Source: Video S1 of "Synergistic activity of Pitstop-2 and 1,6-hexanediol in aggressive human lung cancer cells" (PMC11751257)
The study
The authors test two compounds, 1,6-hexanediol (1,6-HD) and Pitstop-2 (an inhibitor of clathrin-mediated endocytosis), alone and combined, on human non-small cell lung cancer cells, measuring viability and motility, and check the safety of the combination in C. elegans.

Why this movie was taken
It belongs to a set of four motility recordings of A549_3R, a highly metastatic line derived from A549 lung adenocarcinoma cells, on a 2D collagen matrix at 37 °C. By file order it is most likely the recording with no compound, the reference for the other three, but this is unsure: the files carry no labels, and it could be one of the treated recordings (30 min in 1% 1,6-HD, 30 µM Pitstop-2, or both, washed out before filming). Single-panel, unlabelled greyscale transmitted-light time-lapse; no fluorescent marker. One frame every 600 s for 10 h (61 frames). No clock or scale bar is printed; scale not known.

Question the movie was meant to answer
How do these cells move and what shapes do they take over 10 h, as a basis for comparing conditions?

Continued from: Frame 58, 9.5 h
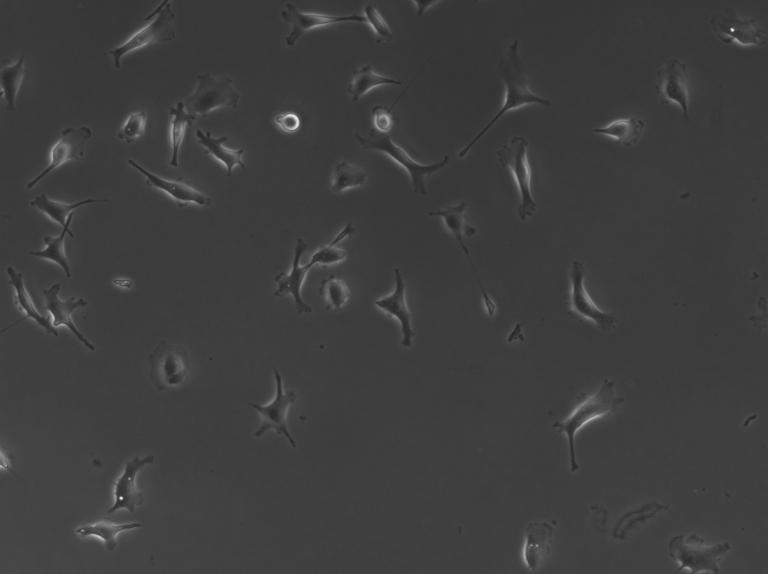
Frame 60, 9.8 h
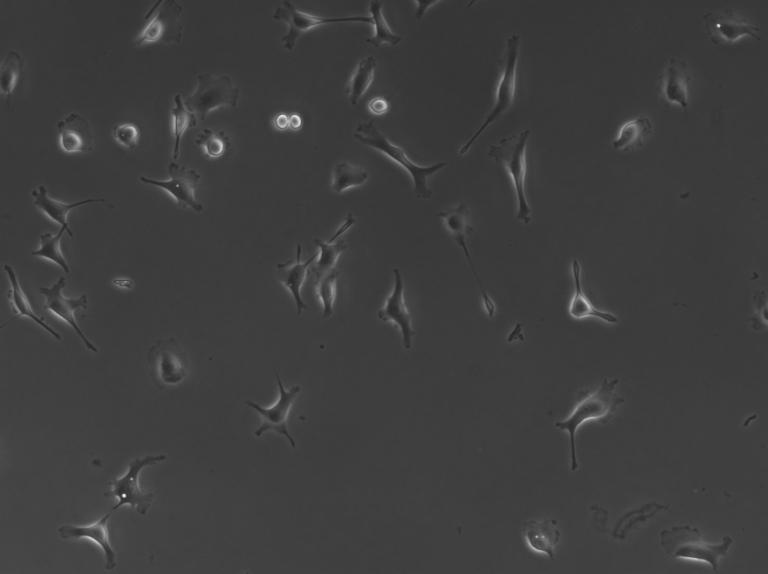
The sphere upper left of centre was in mitosis: it stays round through 9.7 h and is two equal, touching daughters by 9.8 h, roughly half an hour after its processes collapsed, like the earlier divisions.

Several neighbours also round up, but less decisively. The ragged cell to its left contracts by 9.7 h and is a bright sphere among short projections, probably retraction fibres, by 9.8 h. It is the right-hand daughter of the first division, only 5.5 h old, so contraction is likelier than a second mitosis. The small sphere's strand is no longer visible by 9.8 h; it is still undivided about 50 min after rounding and covers roughly a fifth less area than the cells that divided, so losing its last anchorage explains its roundness better than mitosis. The bent right-hand cell gathers its body at the corner, leaving two thin arms attached.

Other releases look migratory. The left-hand spindle shortens by 9.7 h and opens a ruffled lamella across its old axis by 9.8 h, probably as Rac-driven assembly restarts on a new edge. The former star-shaped cell drops its side arm, restoring one long tail. The tethered cell's strand still holds.

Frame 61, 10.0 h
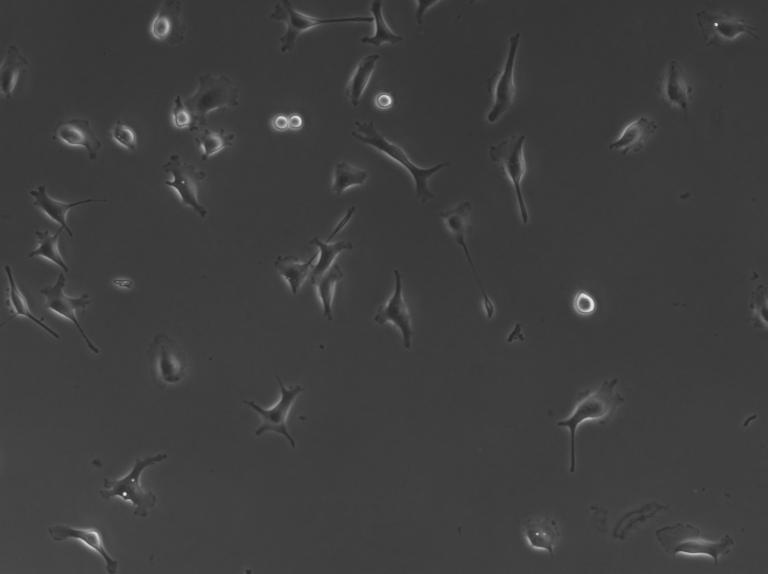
The bent right-hand cell gives up both arms within about 10 min and becomes a bright, nearly smooth sphere as large as earlier cells that went on to divide. Mitotic entry, with adhesions dismantled and the cortex stiffened, is therefore likely, but the recording ends before division could confirm it. The small sphere beside its former partner above centre is rounder but also undivided, an hour after rounding. The newest daughters stay round and touching.

The ragged cell left of those daughters flattens into an angular shape, so its rounding was contraction. Its spindle-shaped sister from the first division does the reverse, collapsing into a compact body.

The long spindle right of centre recoils its lower tail to a blunt stump, and the lower-left pair loses its connecting process, probably through myosin II tension. The tethered cell's strand holds to the end: its rear anchor shifted toward the body in steps but never let go completely. Adhesion release, repolarisation and division all work here, but they do not identify the condition.

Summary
Isolated A549_3R carcinoma cells moved by extending protrusions, stretching between adhesions and releasing one end; the likely drivers are Rac-dependent actin assembly and myosin II tension. At 0.0 h about three quarters were near-round. They chose edges by 0.7 h and formed spindles or multipolar shapes by 2.0 h, when under a third were near-round. From 2.7 h, tails recoiled, often within one 10 min interval. Release sometimes advanced the body, as in the left-hand cell whose front opened before its tail let go (7.8–8.2 h), but often it only reset polarity.

Three cells rounded and divided by 4.3, 6.0 and 9.8 h, each about half an hour after rounding. The first two pairs of daughters respread and polarised; the last were still round at the end. Other cells rounded without dividing, including both daughters of the first division, so rounding alone does not mark mitosis. One right-hand cell was still a bright sphere, probably mitotic, at 10.0 h. Some withdrawals coincided with contact, but there was no consistent repulsion.

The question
The movie answers this partly. Cells change from broad, round forms (0.0 h) to spindles, stars and long-tailed shapes (4.0–6.5 h), and mixed shapes persist at 8.5 and 10.0 h. Movement is intermittent, with frequent reversals. Taking the width of a rounded mitotic cell (about 20 pixels) as a ruler, the median net shift in 1 h was about a third of that width. Some cells travelled four to five widths in all, while the multipolar cell below centre ended almost where it began. Automatic tracking loses abrupt moves, so these are minimum estimates.

Measured the same way, the recordings listed second and fourth contain rounder cells that move less (median about 4 and 5 pixels in 1 h, against 7 here), whereas the third contains more elongated cells that move slightly more (about 9.5). This assumes equal magnification and 5 min frames in those files. The order fits this being the untreated recording, but the files are unlabelled and each condition has one field, so neither the condition nor a drug effect is established.

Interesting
First, the tethered cell keeps a long tail from 4.0 to 10.0 h by changing its anchor. A mid-tail adhesion gives way near 5.5 h, the far tip withdraws to a second site between 6.3 and 7.5 h, and the end shifts again between 9.0 and 9.5 h. The steps are clear; slippage versus new adhesion is not. Labelled paxillin, traction microscopy and laser cutting would test it.

Second, one presumed sister separates its front from its body: from 3.7 h a paddle-shaped tip advances on a thin strand while the small, round body follows, until the strand is lost by 9.8 h. The advance is clear to about 6 h, when the tip leaves view; how the strand transmits force is a guess. Labelled actin, microtubules and myosin would help.

Third, the bottom-right cell's arm stays on a strip that settled from the medium at 0.3 h from 3.2 to 7.3 h, then recoils without moving it. It may be a chance anchor; its composition is unknown. Similar fragments landed elsewhere before cells reached them, so they are not trails. Collagen and membrane stains would identify them.

